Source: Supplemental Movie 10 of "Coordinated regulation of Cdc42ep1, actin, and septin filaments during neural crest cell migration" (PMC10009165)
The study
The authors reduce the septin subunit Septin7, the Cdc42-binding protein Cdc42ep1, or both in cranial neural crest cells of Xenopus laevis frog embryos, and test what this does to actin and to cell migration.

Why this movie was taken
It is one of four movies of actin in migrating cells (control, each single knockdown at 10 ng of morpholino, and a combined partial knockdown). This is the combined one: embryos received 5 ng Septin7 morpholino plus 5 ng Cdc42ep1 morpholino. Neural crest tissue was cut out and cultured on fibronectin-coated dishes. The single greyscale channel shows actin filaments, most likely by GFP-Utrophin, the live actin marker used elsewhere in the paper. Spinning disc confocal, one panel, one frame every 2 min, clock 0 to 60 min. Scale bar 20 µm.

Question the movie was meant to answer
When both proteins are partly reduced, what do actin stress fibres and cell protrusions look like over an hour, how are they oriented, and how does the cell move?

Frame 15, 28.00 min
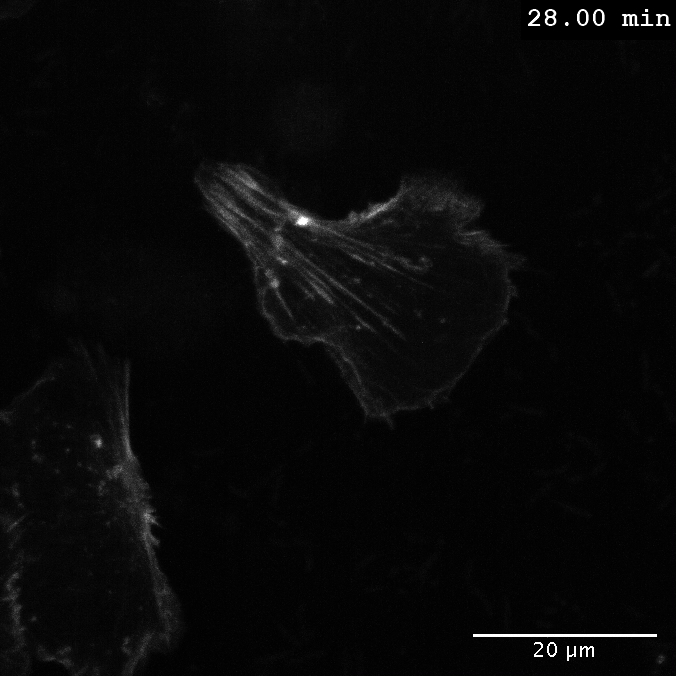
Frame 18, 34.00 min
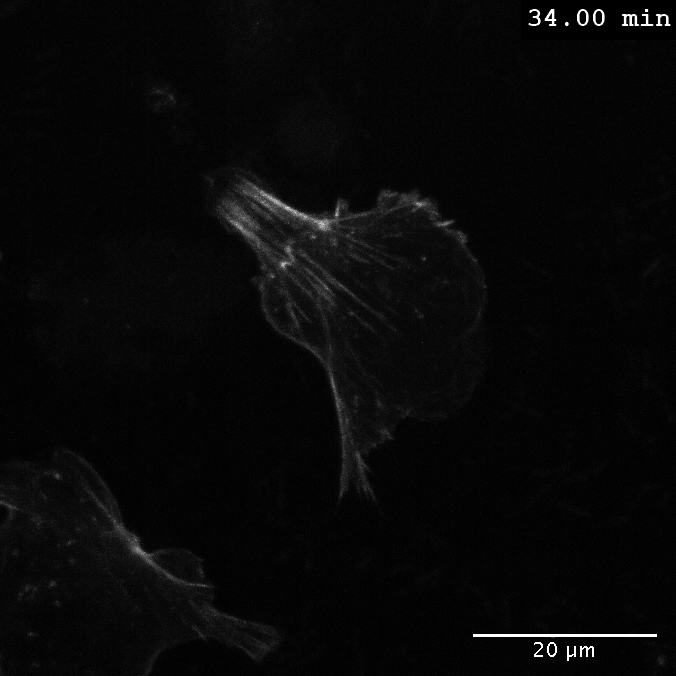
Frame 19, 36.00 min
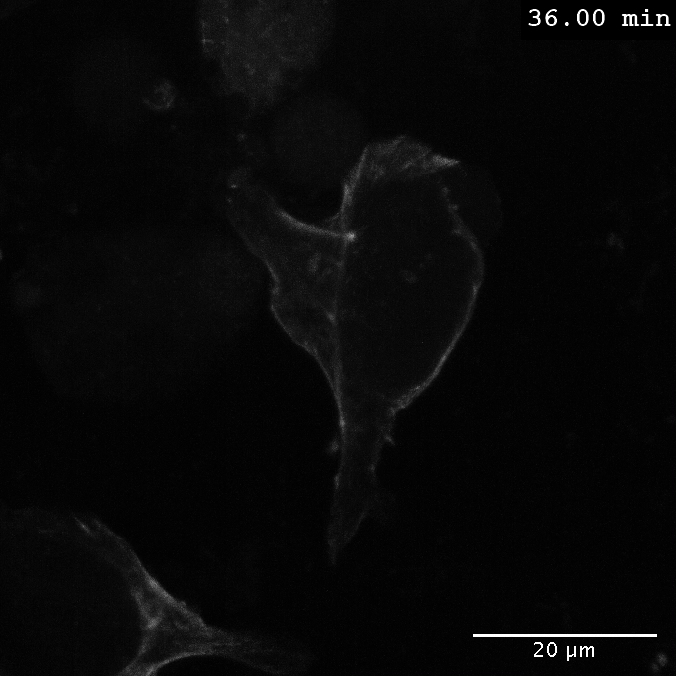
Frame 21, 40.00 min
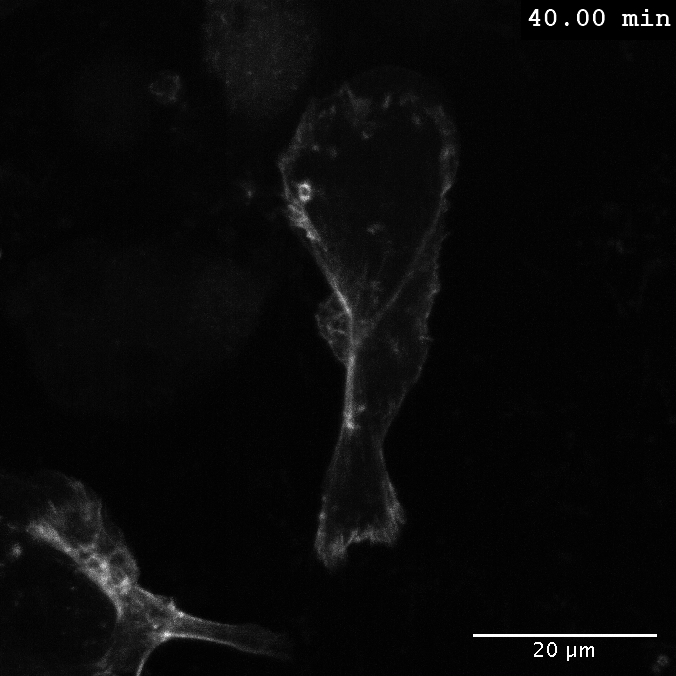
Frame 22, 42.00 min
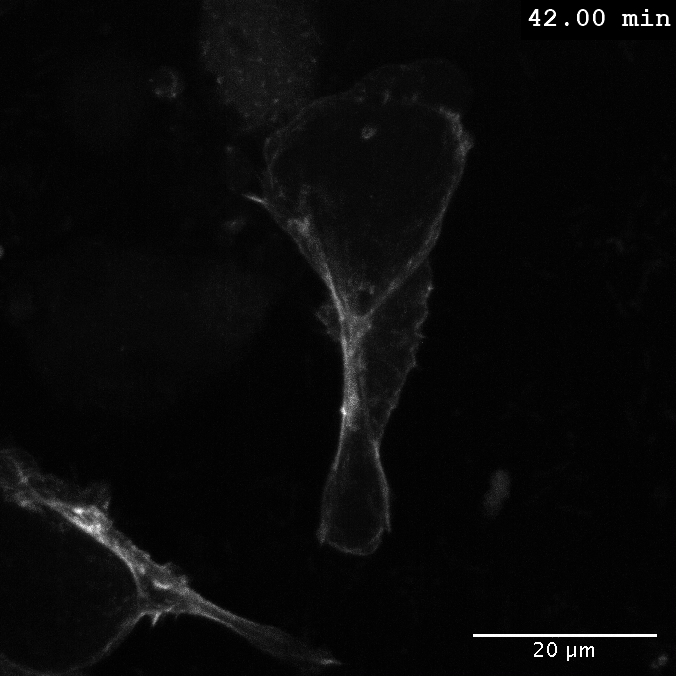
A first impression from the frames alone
In both turns, an actin structure lying across the fan comes before the next long axis. Seen: from 28 to 34 min, bright spots form a broken band across the fan's waist, level with the focus on the concave edge. At 36 min an actin ridge through that focus joins the upper lobe to the lower process, along the new axis. From 48 min an arc crosses the second fan, and by 58-60 min the cell lies along its direction. The notes proposed reuse only for the second turn. Inference: transverse contractile actin between tail and body may set the next axis, which would explain why both turns are nearly crosswise. The focus shift at 36 min weakens continuity in the first turn.

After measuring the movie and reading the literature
Actin arc across a turning neural crest cell
In one of two turns of one frog neural crest cell, an actin arc between body and tail lay along the next long axis; the other turn does not bear out the match, an untreated cell has a similar arc, and whether the arc steers anything is untested.

First, what stands against the finding. It claims both turns of this cell; only 1 of 2 fits. The tests of cause (cutting the arc, labelling myosin, scoring many turns) cannot be made from these movies.

Second turn. From 40 min a V-shaped edge joins the two sides of the fan, and at 48 min it is a continuous arc between body and tail. Its ridge score at 48, 50, 52 and 56 min exceeds every box placed elsewhere in the cell; at 54 min the arc is not visible and the margin is small. The axis turns about 88 degrees, to lie along it.

First turn. A broken band is visible at 28-34 min, but it scores no higher than the same waist at 12-26 min, when the axis was mostly steady. A collinearity test is negative in all four frames. The lower lobe of the new axis was out at 24 min, before the band. The turn is 55-65 degrees, oblique. The ridge at 36 min appears exactly when the focal plane leaves the substrate: debris texture falls by a quarter and a floating blob more than doubles in brightness. It also lies 5-7 um from the band. Continuity is unproven, and part of the sudden loss of stress fibres may be optical.

Control. One untreated cell shows a similar arc from a bright node while its tail withdraws, so knockdown is not needed to make one. It had not completed a crosswise turn by 60 min, so it does not repeat the full sequence. The single-knockdown cells keep no fan and tail and cannot test it.

My reading, an inference, is geometric: a T-shaped cell that loses its stem is left with its crossbar, and the arc runs along that crossbar. Steering is not excluded in the second turn, because the V precedes the side lobe at 46 min, though the V itself scores weakly.

My own shuffle test proved unspecific, giving z above 4 where no arc is visible; I therefore lean on the shifted-box comparison and the images.

The paper reports reoriented fibres and shows this cell in Figure 6, arc visible but not discussed in the passages read. Figure 2 and a supplementary actin-septin figure add no turning data. Arcs maturing into ventral fibres are known (PMC4714978). What remains new is a single instance. The useful by-product is a caution that fibre loss between 34 and 36 min coincides with a focus change.

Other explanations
1) The transverse structure sets the next axis. FOR: direction match in 1 of 2 turns. AGAINST: in the other, the band is no stronger than in frames with a steady axis, the lobe came first and the turn is oblique. About 0.1.
2) The 36-min ridge is a higher optical section through the border of the raised cell body. FOR: focus markers step in that frame. AGAINST: a real bundle at that height is possible. About 0.75 for the ridge; compatible with the best explanation.
3) A front-derived transverse arc matures into a ventral fibre. FOR: radial fibres above the arc at 48-56 min; published route (PMC4714978). AGAINST: at 40-46 min the V grows from the side edges. About 0.2 as a contribution.
4) Effect of the knockdown. AGAINST: 1 of 1 control cell has a similar arc. About 0.05; rates cannot be compared with one cell each.
5) Noise. Unlikely for 48, 50, 52, 56 min (raw score above every shifted box); cannot be rejected for the 28-min band.

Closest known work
Nearest opened: PMC4714978 (passages). Transverse arcs fuse into contractile ventral fibres anchored at both ends, perpendicular to lamellipodium extension. Same kind of structure; differs in human cultured cells and no turning. PMC10009165 (opened, passages): same cell and turns, arc not discussed. PMC3718327 (opened, review passages): stress fibre subtypes; ventral fibres suppress protrusion at the trailing edge. PMC5863766 (opened, passages): Dictyostelium turns begun by front or rear, no arc. PMC6050267 (search abstract only): keratocyte fibres nearly perpendicular to migration. Left as new: one instance of an arc at a retracting tail lying along the next axis in a crest cell. My title and abstract searches found no paper scoring this; they do not prove absence.

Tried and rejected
Spot-collinearity on the first band: negative at 28-34 min, positive in some earlier frames. Shuffle z: not specific, so replaced by raw score against shifted boxes. Uncleaned masks touched a neighbouring blob from 36 min; cleaned before quoting late angles. Cleaned axes at 50-56 min are unstable because elongation is only 1.2-1.3. Control masks miss dark interior from about 44 min, so its late axis (87 to 54 deg) is only rough. Repeated frames and heavy saturation: not found. Bleaching not analysed.

